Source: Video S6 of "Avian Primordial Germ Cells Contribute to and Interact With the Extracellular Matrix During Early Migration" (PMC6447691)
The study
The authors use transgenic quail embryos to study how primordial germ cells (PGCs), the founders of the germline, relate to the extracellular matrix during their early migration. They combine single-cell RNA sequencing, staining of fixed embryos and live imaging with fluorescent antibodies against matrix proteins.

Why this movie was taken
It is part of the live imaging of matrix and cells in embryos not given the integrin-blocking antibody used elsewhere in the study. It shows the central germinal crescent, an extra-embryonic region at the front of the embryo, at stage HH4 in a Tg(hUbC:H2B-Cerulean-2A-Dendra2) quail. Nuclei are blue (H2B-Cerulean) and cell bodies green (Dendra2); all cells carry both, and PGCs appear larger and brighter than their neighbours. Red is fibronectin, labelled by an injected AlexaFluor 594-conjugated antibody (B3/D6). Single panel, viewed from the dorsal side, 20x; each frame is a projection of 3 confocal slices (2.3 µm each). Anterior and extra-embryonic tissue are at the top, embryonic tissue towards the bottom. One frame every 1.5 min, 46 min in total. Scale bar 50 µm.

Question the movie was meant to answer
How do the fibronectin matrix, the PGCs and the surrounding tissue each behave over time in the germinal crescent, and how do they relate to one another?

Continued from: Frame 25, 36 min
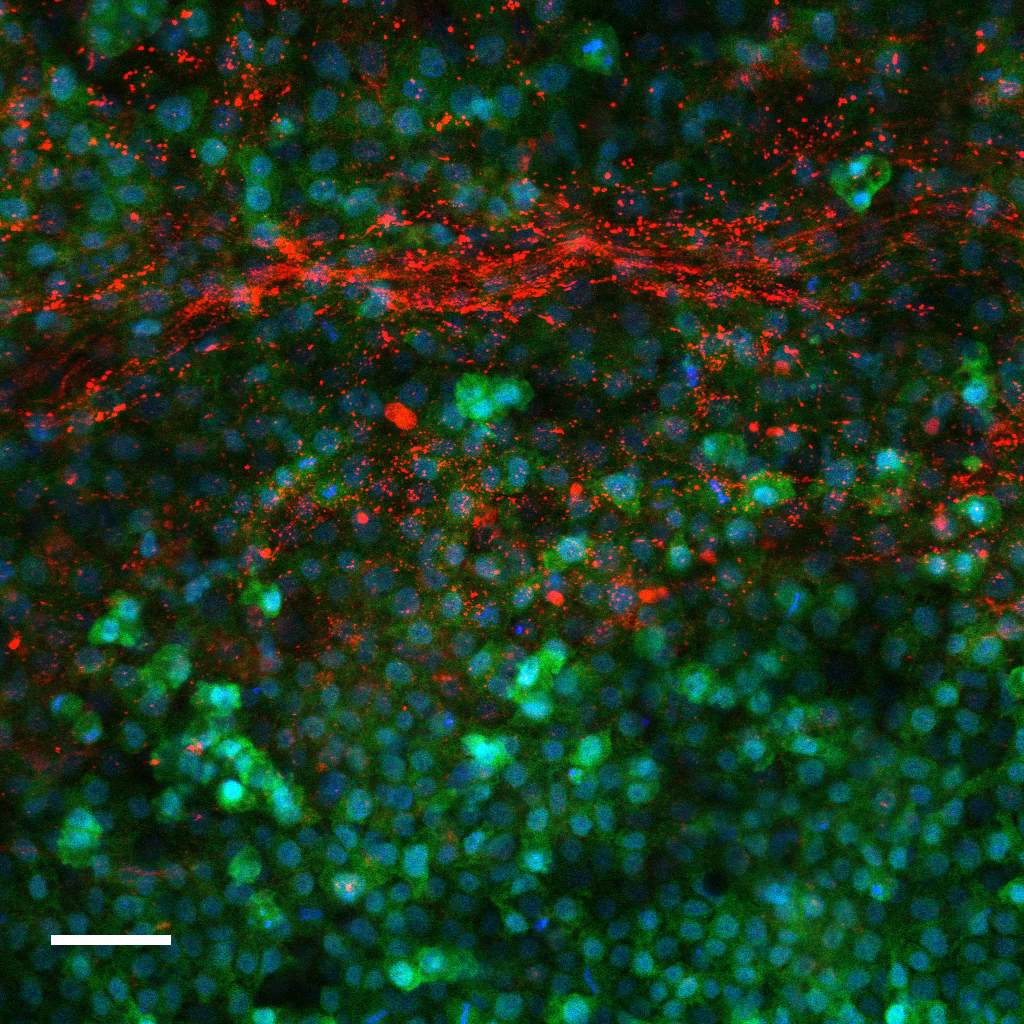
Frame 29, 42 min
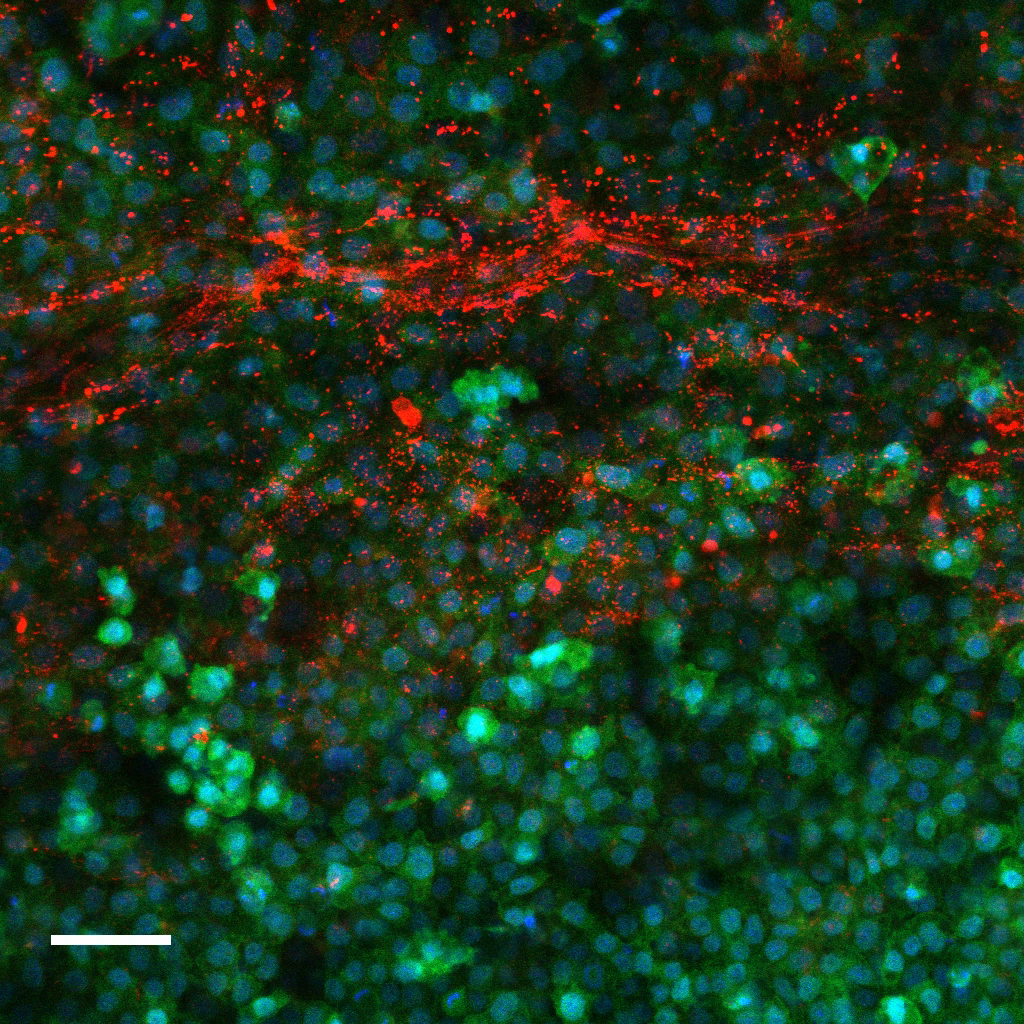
The candidate PGCs in the lateral group pull together: their chain shortens into a compact cluster studded with small, rounded Dendra2-positive lobes. The lobes' return after the smoother phase strengthens the case for repeated blebbing over cell death, although overlapping cells entering focus could add to the appearance. One very bright member shifts about 10 µm laterally without advancing, so cells still move within the group.

Nearer the midline, the spiky cell rounds up and now advances about 10 µm, against roughly 3 µm for surrounding nuclei. Its neighbour stretches obliquely and moves about 9 µm forward and 8 µm sideways. Protrusion and rounding thus accompany irregular movement, without a shared direction.

The fibronectin band stays essentially still, but its bend sharpens into a peak with a short anterior spur and fibrils converging on it, suggesting concentrated local traction. The dense patch hardly moves, while nuclei slip past it by about 4 µm. A compact fibronectin-rich body nearer the embryo shifts sideways about 11 µm, so labelled fibronectin does not always report the fixed matrix; a moving cell probably carries it.

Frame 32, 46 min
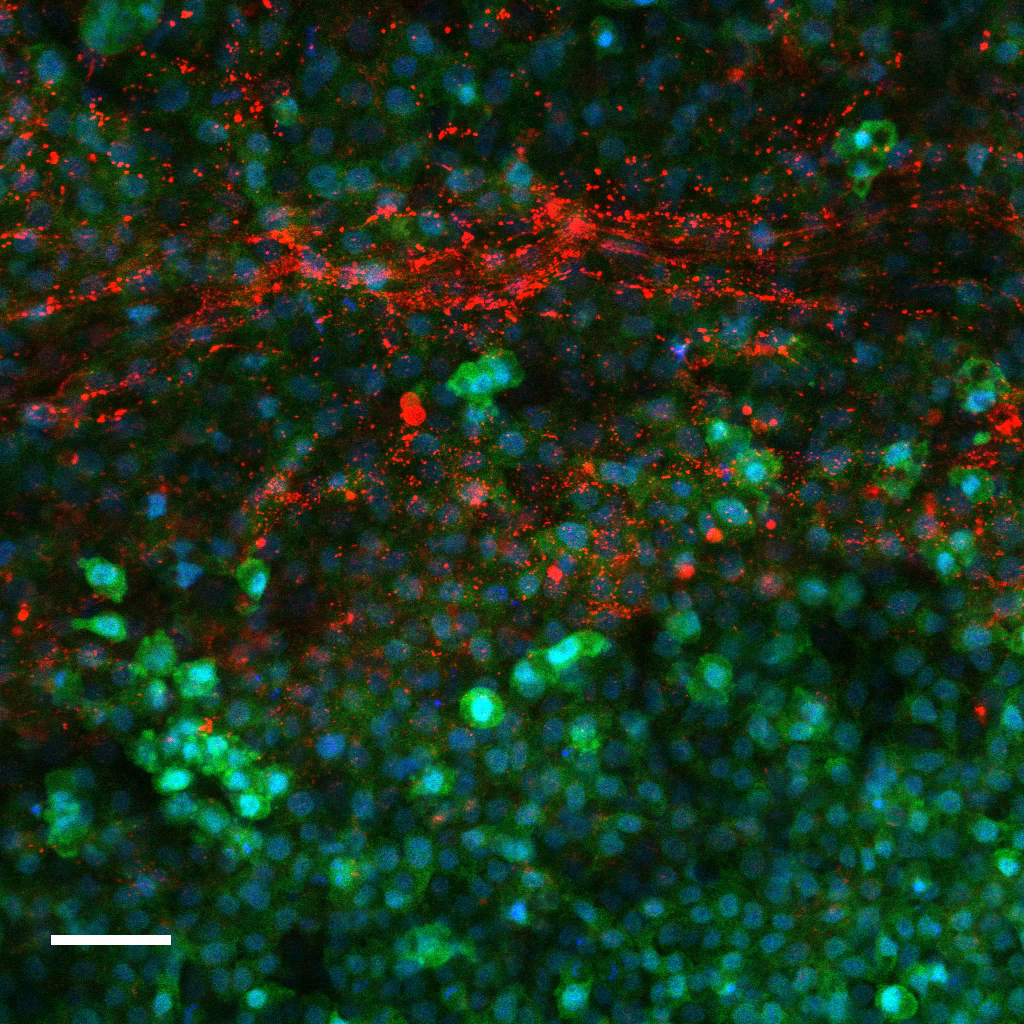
The candidate PGCs loosen their lateral cluster, weakening the idea that stable contacts were holding it together. Its rounded members spread around a central gap, and one bright cell elongates toward the midline with a Dendra2-rich lobe leading, then rounds up again. In under five minutes it travels about 17 µm sideways and 4 to 5 µm back toward the embryo, against tissue flow, good evidence of active migration. Just anterior, a bright cell shifts obliquely about 7 µm, and another changes from round to a teardrop with a lateral point, probably a protrusion, while its body moves only 2 to 3 µm each way. Nearer the midline, another rounds up smoothly while advancing about 8 µm.

Nearby fibronectin deposits mostly advance 4 µm, whereas the band's peak gains about 2 to 3 µm and its dense patch hardly moves. One compact fibronectin-rich body keeps moving sideways, by about 5 µm; the two-lobed body behind the band stays nearly in place.

By the end, tissue flow has carried ordinary nuclei about 50 µm across the band, which itself advanced only about 20 µm. The bright cluster just behind it gained only 10 to 13 µm net. PGCs therefore neither simply ride this layer nor stay fixed to the fibrils; whether they pull on or follow fibronectin remains unresolved.

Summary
In this gastrulating crescent, tissue flow, a deformable matrix and motile cells act together but are only loosely coupled. Throughout, ordinary cells travel anteriorly, about 50 µm in 46 min near the band. The aligned fibronectin band advances more slowly from the start, about 20 µm in all, and stops after about 30 min while nuclei keep crossing it. Punctate deposits move about 34 µm just behind the band and about 40 µm nearer the embryo, where they almost keep pace with cells. Tissue therefore probably slides over better-anchored fibrils. From 24 min the band bends into a sharpening peak without breaking, as uneven traction would predict.

Dendra2-bright candidate PGCs depart from this flow in several ways. Some move sideways and reverse by 24 min, one outruns the tissue by 30 min, and others stall in a lateral group at 36 min that compacts at 42 min and loosens at 46 min. Just behind the band, bright cells retreat between about 19 and 30 min, gather into a lobed cluster and gain only 10 to 13 µm net. Rounding, rapid lobes and a late pointed protrusion suggest actomyosin-driven motility with transient contacts. Several complete anaphases, including two in Dendra2-positive cells at about 33 min, show that the crescent keeps proliferating.

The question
The movie answers this partly. Surrounding tissue moves anteriorly throughout; fibronectin puncta near the embryo move almost with it, but the fibrillar band advances at about half its pace or less, already between 0 and 6 min, then stalls and deforms between 30 and 46 min. Fibronectin is thus neither fixed nor locked to the cells. Candidate PGCs are partly carried by the flow but also move individually, best shown by the paired sideways travel at 19 to 24 min, the cluster's retreat behind the band at 19 to 30 min, and a 17 µm sideways run against tissue flow at 42 to 46 min. The sideways shifts in the lateral group around 30 min are weaker evidence, because tissue there drifts the same way. The movie does not show whether PGCs grip, follow or remodel fibronectin. Identity rests on appearance, and the thin projection leaves layer sliding and focus changes possible.

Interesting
The bright cluster behind the band lags tissue nuclei by about 40 µm and the band itself by several micrometres. Its cells may be pulling on one another or held in a slower, deeper layer. The lag is certain, the cause unknown. Deep z-stacks with PGC and membrane markers, and blocking of cell-cell adhesion, would separate these.

A Dendra2-bright cell lateral to the dense patch passes from among the fibrils at 0 min to anterior of the band by 46 min, advancing about 44 µm, close to nearby nuclei, and containing dark cavities from about 27 min. The band is probably not a barrier to it, and tissue transport could explain the passage. The cavities could be yolk or lipid vacuoles, or signs of degeneration. Lipid dye and a death reporter would test this.

The band develops a local peak between 24 and 46 min. One cell group may be pulling it, or the band may be buckling. The bending is certain, the cause speculative. Laser cuts beside the peak, with actomyosin imaging, could distinguish tension from compression.

Compact fibronectin-rich bodies persist and sometimes move unlike nearby deposits. They could be cells internalising matrix or antibody, or labelled debris. Confidence is moderate that they are not fixed fibrils. Control antibodies, membrane and lysosome labels, and endocytosis inhibitors would help.

